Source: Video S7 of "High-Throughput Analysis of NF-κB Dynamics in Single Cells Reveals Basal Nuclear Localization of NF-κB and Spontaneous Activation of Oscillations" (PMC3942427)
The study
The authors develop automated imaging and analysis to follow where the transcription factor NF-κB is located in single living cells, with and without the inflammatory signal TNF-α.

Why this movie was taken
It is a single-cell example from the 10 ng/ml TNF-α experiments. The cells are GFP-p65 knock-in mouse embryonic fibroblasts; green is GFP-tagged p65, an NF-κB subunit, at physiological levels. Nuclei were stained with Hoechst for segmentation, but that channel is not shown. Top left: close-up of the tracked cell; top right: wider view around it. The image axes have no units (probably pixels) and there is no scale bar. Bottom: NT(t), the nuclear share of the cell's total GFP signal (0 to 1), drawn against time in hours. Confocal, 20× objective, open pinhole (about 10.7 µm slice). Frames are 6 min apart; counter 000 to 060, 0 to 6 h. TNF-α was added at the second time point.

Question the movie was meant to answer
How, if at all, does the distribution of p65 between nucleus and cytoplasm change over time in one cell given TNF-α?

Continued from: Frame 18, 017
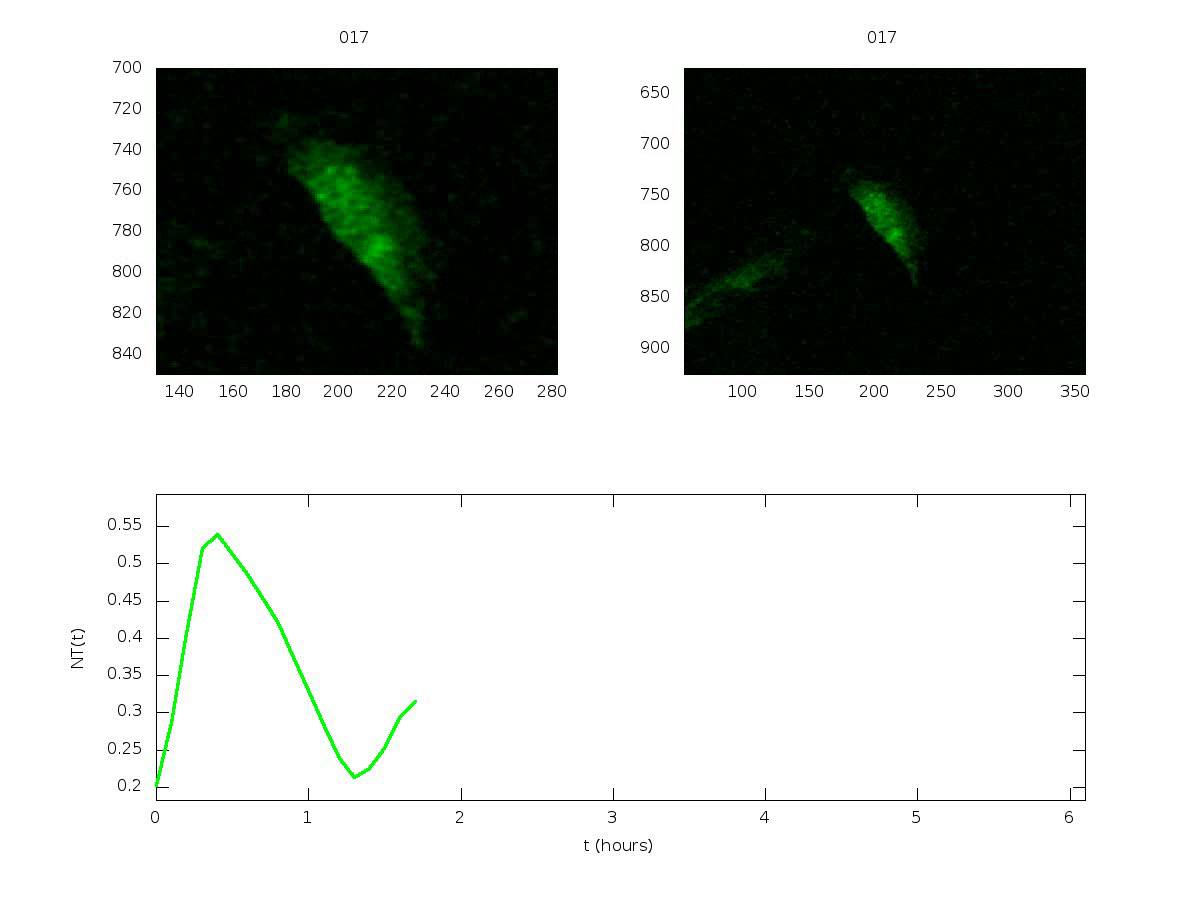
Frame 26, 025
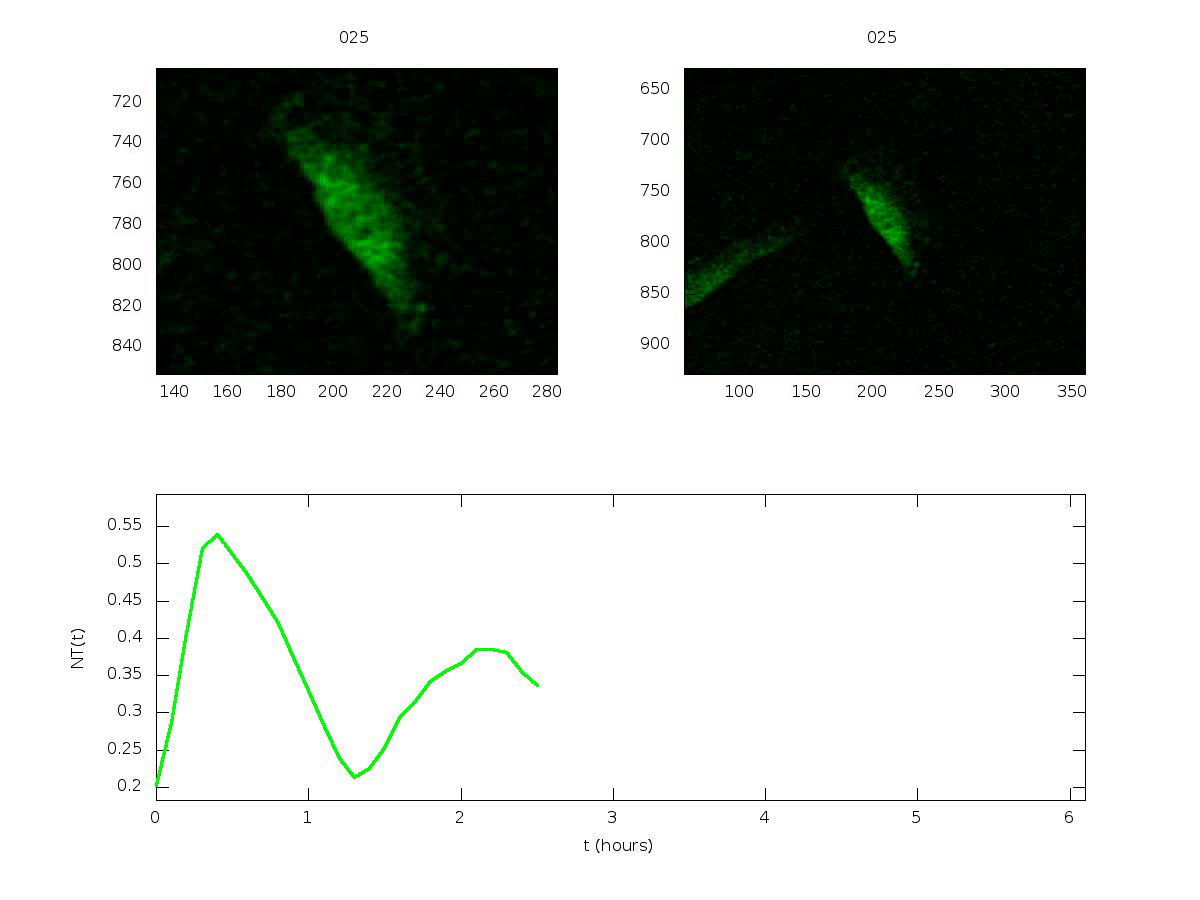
The fibroblast completes a second, weaker entry of p65 and has begun to reverse it. The nuclear share climbs from about 0.315 to a rounded peak near 0.385 at clocks 021–022, about two hours after TNF-α, then slips to 0.336 by 025. The nucleus becomes moderately brighter than the cytoplasm beside it, by about 20–40% over 018–022 against about 80% at the first peak, and loses nearly all that contrast by 025. Images and measurement therefore agree on entry and reversal, although no dark nucleus has reappeared.

The rise from the trough was about half the first and took twice as long, 48 min against 24. Probably the cell started this round with more IκBα and with IKK damped by A20 or still recovering, so less p65 was freed; fading TNF-α is another possibility. The peaks lie about 105 min apart, near the 90 min most common in other work on GFP-p65 knock-in fibroblasts (PMC4798970) and consistent with a second round of IκBα feedback. The neighbour keeps a dark nucleus until about 021–022 and only fills it by 025, as this cell empties. The cells no longer keep time together, which points to each cell's own feedback loop rather than a shared second rise in stimulus.

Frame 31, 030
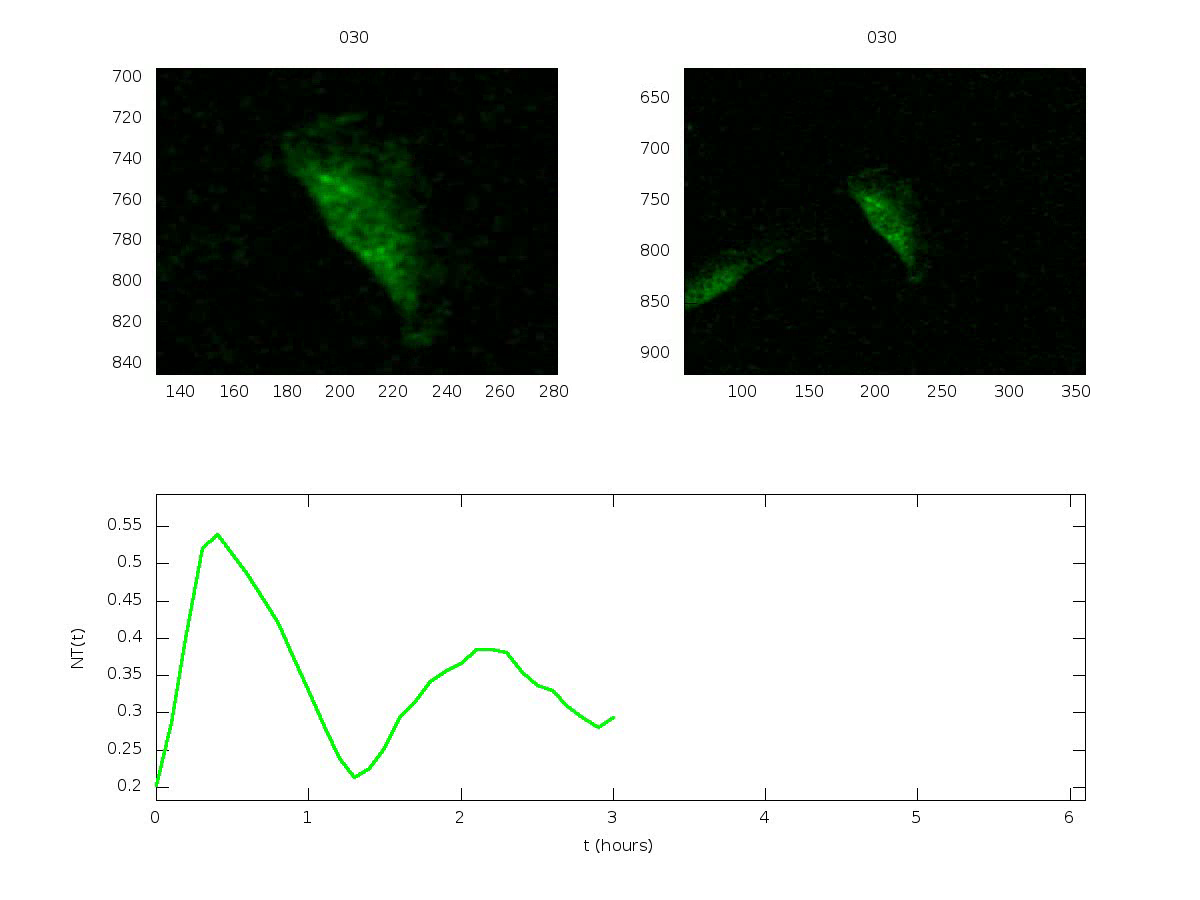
The fibroblast carries on with its second export of p65, but only partly empties its nucleus. The nuclear share falls from about 0.336 to 0.28 at clock 029, 168 min after TNF-α, well above the first trough of 0.21. No dark nucleus with a bright ring returns, and p65 stays mottled and nearly even through the cell's centre. The broad end also spreads a faint fringe, probably a thin lamella. Flattening would leave less cytoplasm over the nucleus, so it may contribute to the drop.

Net loss is about 0.01 to 0.02 per frame, less than half the first export rate. Probably a weaker second pulse induced less new IκBα, while continuing IKK activity kept freeing some p65. A higher trough after a lower peak looks like a damped oscillation. The rise to 0.294 at 030 may start a third entry, but one step of 0.014 cannot establish it.

The neighbour is doing the opposite: by 027–029 its nucleus is again its brightest part, a strong second entry that coincides with this cell's trough. TNF-α is therefore probably still able to drive p65 entry in this culture, and the weaker second round here reflects this cell's own state more than loss of the signal. In other work on these knock-in cells, oscillations are likewise asynchronous after the first peak (PMC4798970).

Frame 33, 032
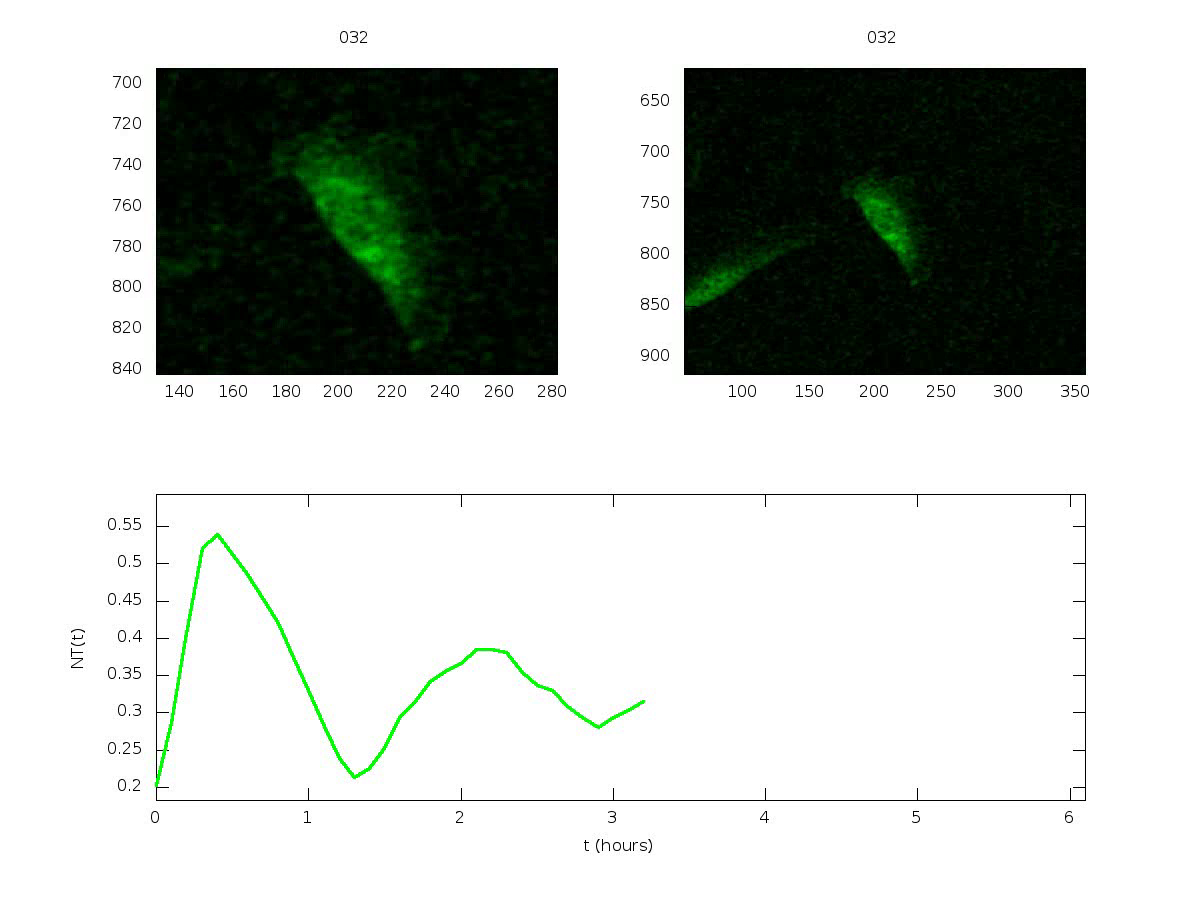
The fibroblast may be starting a third, still gentler entry of p65. The nuclear share has now risen for three successive intervals, from 0.28 at clock 029 to about 0.315 at 032, 186 min after TNF-α. The likely nuclear region remains mottled and hardly brighter than the cytoplasm beside it, so the rise rests mainly on the measurement. The thin lamella at the broad end is clearest at 031 and fainter in the softer 032; losing its dim cytoplasmic p65 from the total could inflate the last step, but the share also rose while the lamella was plain.

The gain is only about 0.01 per frame, without the acceleration seen early in the second entry. Probably residual IKK activity again slightly outpaces IκBα resynthesis. The troughs lie about 96 min apart, near the 105 min between peaks, which supports a repeating feedback loop over random drift. The neighbour's nucleus is still clearly brighter than its cytoplasm, near the height of its own second pulse. A shared third entry is therefore not happening: the neighbour runs roughly half a cycle behind.

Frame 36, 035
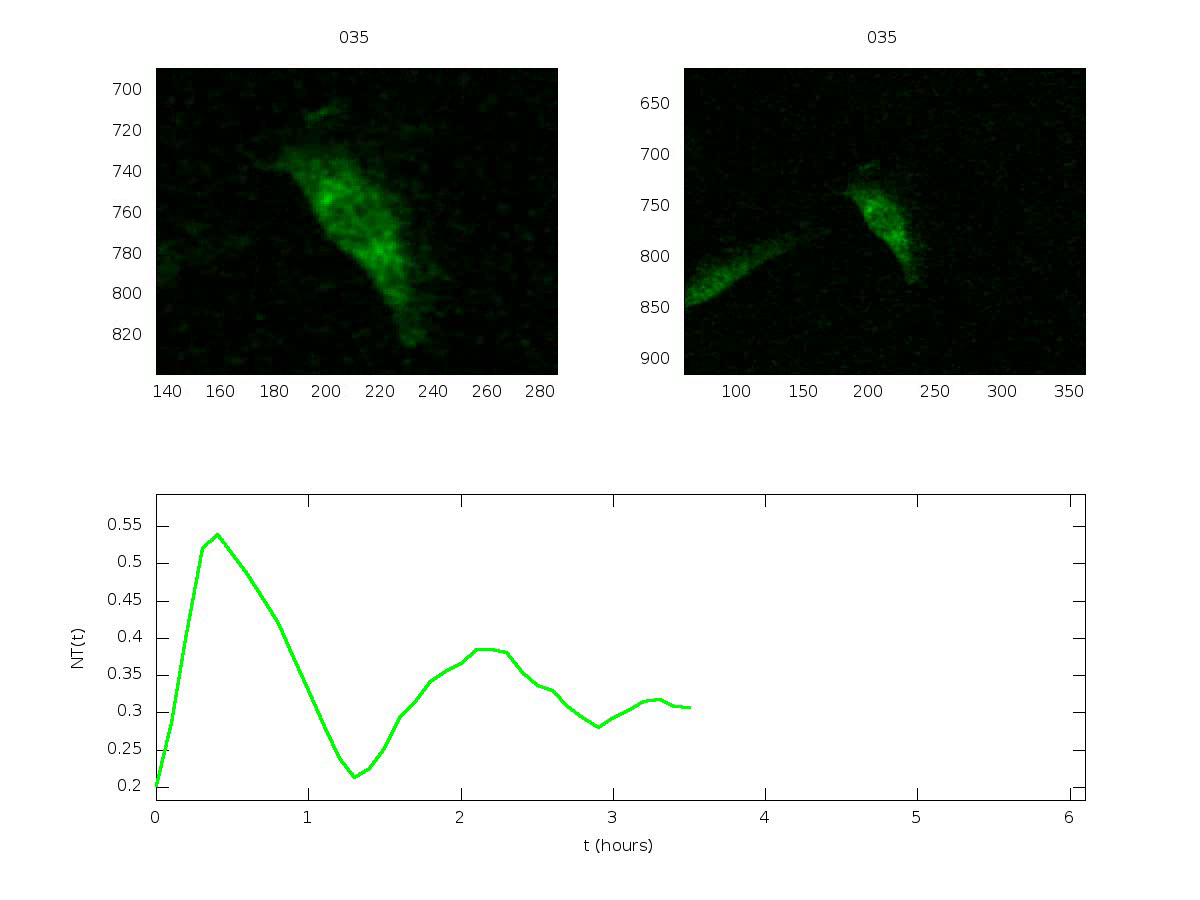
The fibroblast's third p65 entry stalls almost as soon as it begins. The nuclear share edges up to about 0.317 at clock 033, 192 min after TNF-α, then eases to about 0.306 by 035. The likely nuclear region stays mottled, with slightly brighter p65 on either side of its dimmer interior at 035. Import and export are probably close to balance, with residual IKK activity freeing p65 about as fast as IκBα recaptures it.

The rises are shrinking, from about 0.34 to 0.17 to 0.04, as expected of a damped oscillation. However, 033 comes only about 70 min after the second peak, against 105 min between the first two, so this may be a pause or a small fluctuation rather than a true third peak.

At the broad end, the cell pushes out a thin arc, probably the ruffled edge of its lamella. That edge is clear at 033 while the share holds, which weakens the earlier concern that losing the lamella's signal inflated the value at 032.

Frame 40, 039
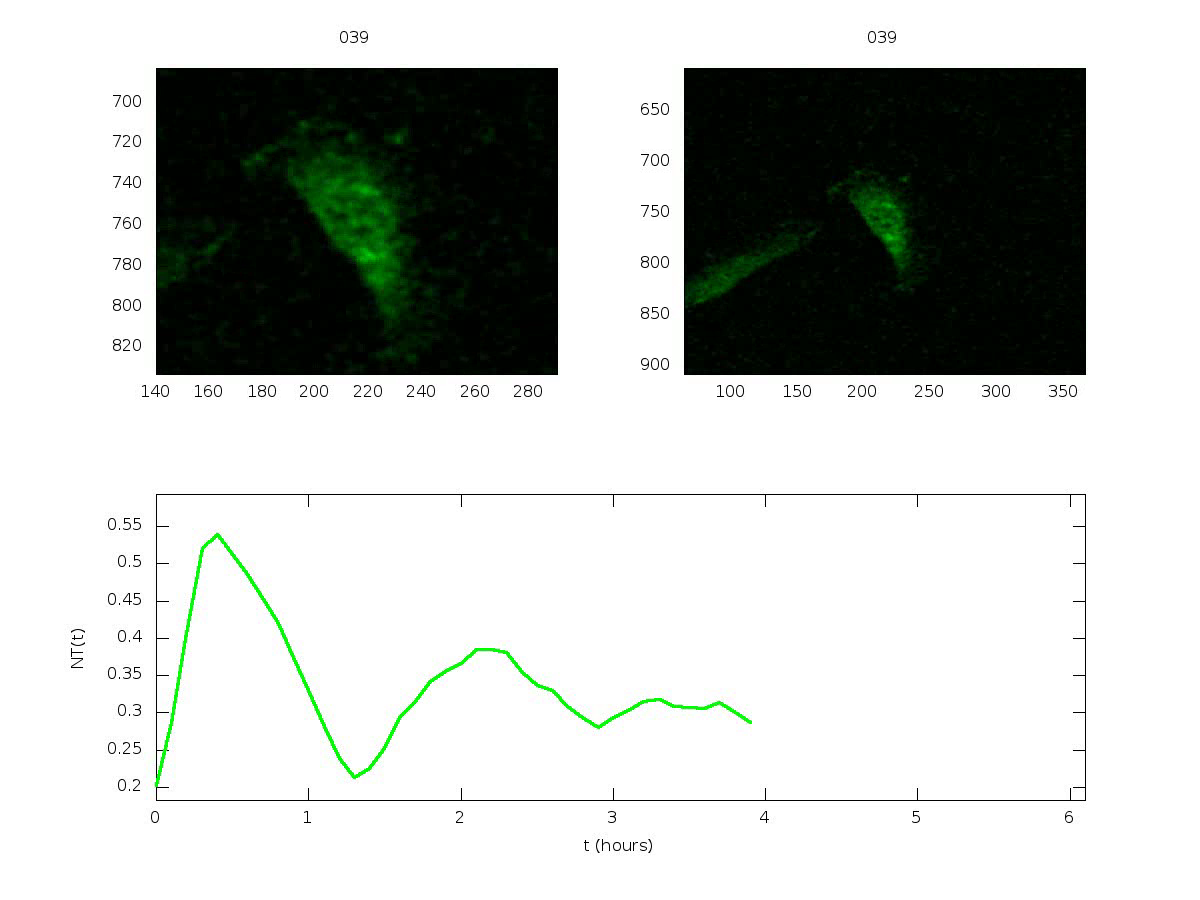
The fibroblast holds p65 import and export near balance for a while longer, then begins a slow net export. The nuclear share stays at about 0.305 through clock 036, ticks up to 0.313 at 037, then falls in two steps to about 0.286 by 039, 228 min after TNF-α. The likely nuclear region remains mottled, without the dark oval of the resting state, so the images alone do not prove the loss.

The cell also spreads a thin lamella around its broad end, plainest at 038–039, with a faint fringe toward the tapered end. Spreading could lower the measured share by adding detectable cytoplasmic p65 and thinning the cytoplasm over the nucleus.

If the fall is real, IκBα recapture probably outpaces its IKK-driven loss again. The third entry then looks like a low plateau spanning 033–037. Its middle lies about 80 min after the second peak, making a weak, damped third cycle more plausible than the 70 min I measured to 033 suggested, though still unproven.

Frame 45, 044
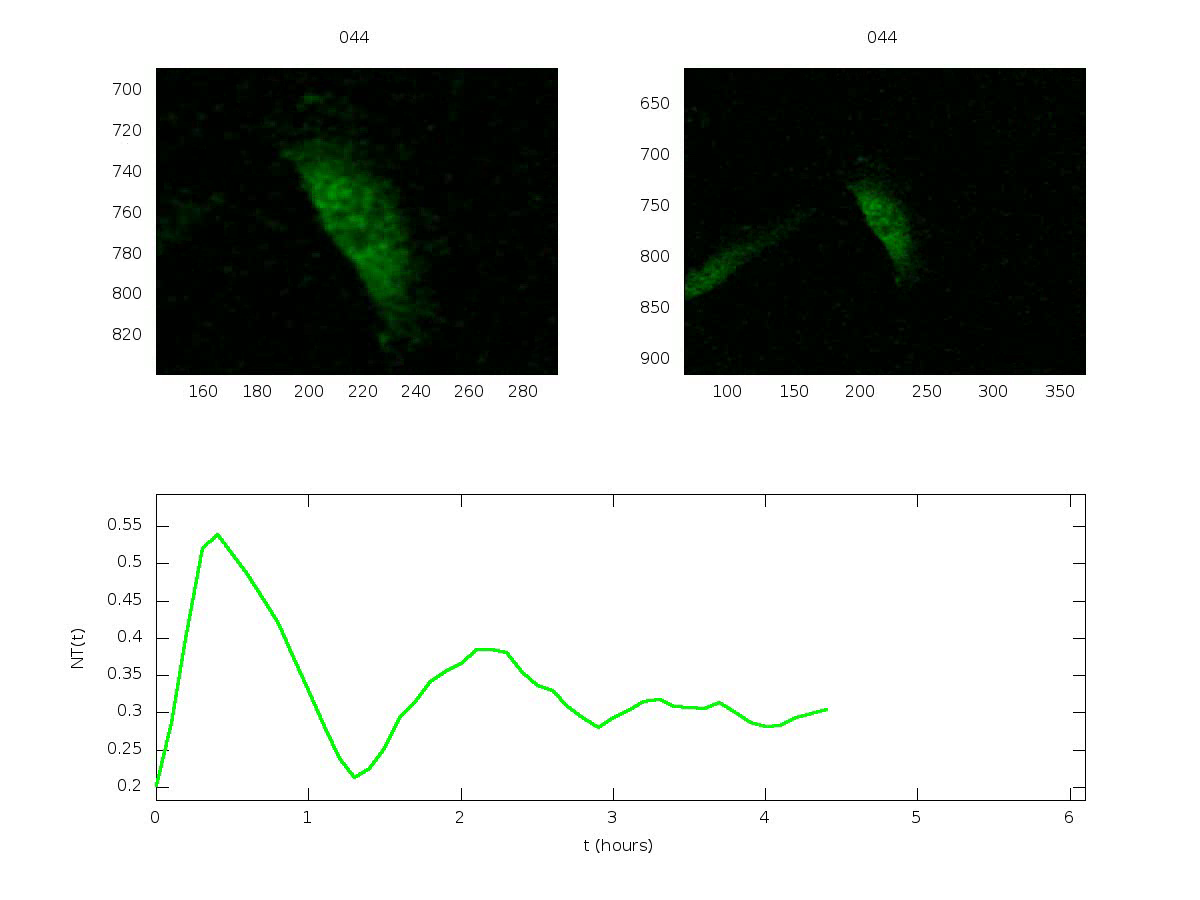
The fibroblast's p65 appears to settle around a raised balance between import and export. The nuclear share bottoms out at about 0.281 at clock 040, 234 min after TNF-α, then climbs gently to about 0.305 by 044. Neither a dark nor a bright nucleus stands out from the mottled p65, so the evidence for this small rise is the measurement alone.

The three falls have shrunk from about 0.33 to 0.105 to 0.035, as in a damped oscillation. The last fall is weak evidence, however: in an unstimulated cell of the same study, the share wobbles by 0.03 or more for hours while the nucleus stays dark. The level itself is more informative, because the last two troughs are almost equal and remain above the starting 0.2, and the nucleus no longer darkens. Probably persistent, weak IKK activity keeps IκBα turning over, so some p65 stays free to shuttle.

Timing fits a regular cycle less well: this trough comes 66 min after the last, against 96 min before. The cell is also broadest near the trough, then slims as its lamella fades by 044, which could inflate the rise. However, the share was already climbing while the fringe remained visible at 043.

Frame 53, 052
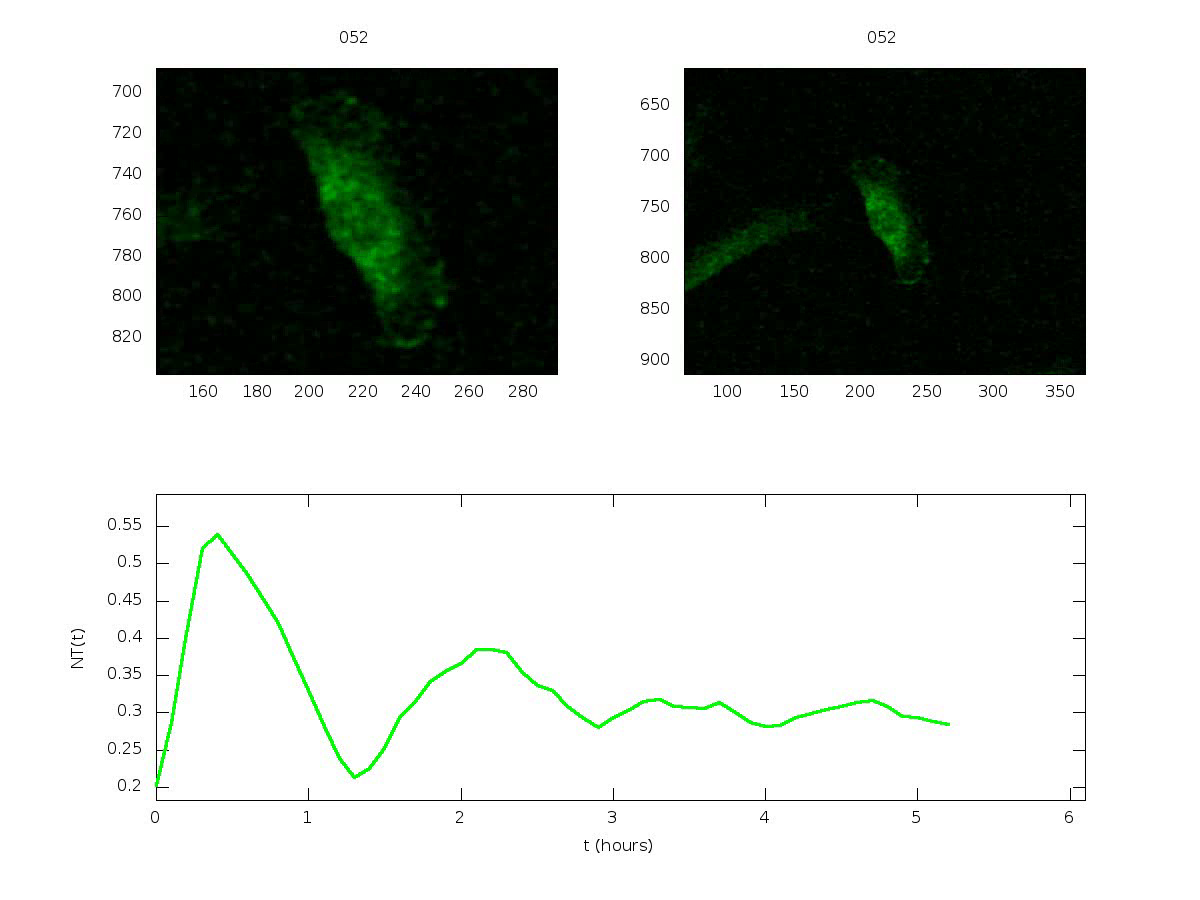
The fibroblast keeps p65 near its raised balance, with no visible pulse. The nuclear share drifts up to about 0.316 at clock 047, 276 min after TNF-α, then down to about 0.284 by 052, almost the previous trough. A slightly dimmer oval with a brighter rim is hinted at from 048, but p65 remains mottled, and the nucleus stays about as bright as the cytoplasm beside it throughout. The images therefore do not confirm that p65 entered and left.

The damping I described has not continued: this rise of about 0.035 matches the third, and the fall is already about 0.03. Changes this small also occur in the unstimulated cell, so they need not be cycles of p65 movement. If they are real, weak IKK activity and IκBα resynthesis may be sustaining them, perhaps nudged by random bursts of IκBα transcription. This peak follows the middle of the third plateau by about 72 min, shorter than the early 105 min, so a regular oscillator is not established.

The cell also spreads thin, ruffled lamellae at both ends as the share falls. Added cytoplasmic signal could produce part of so small a drop.

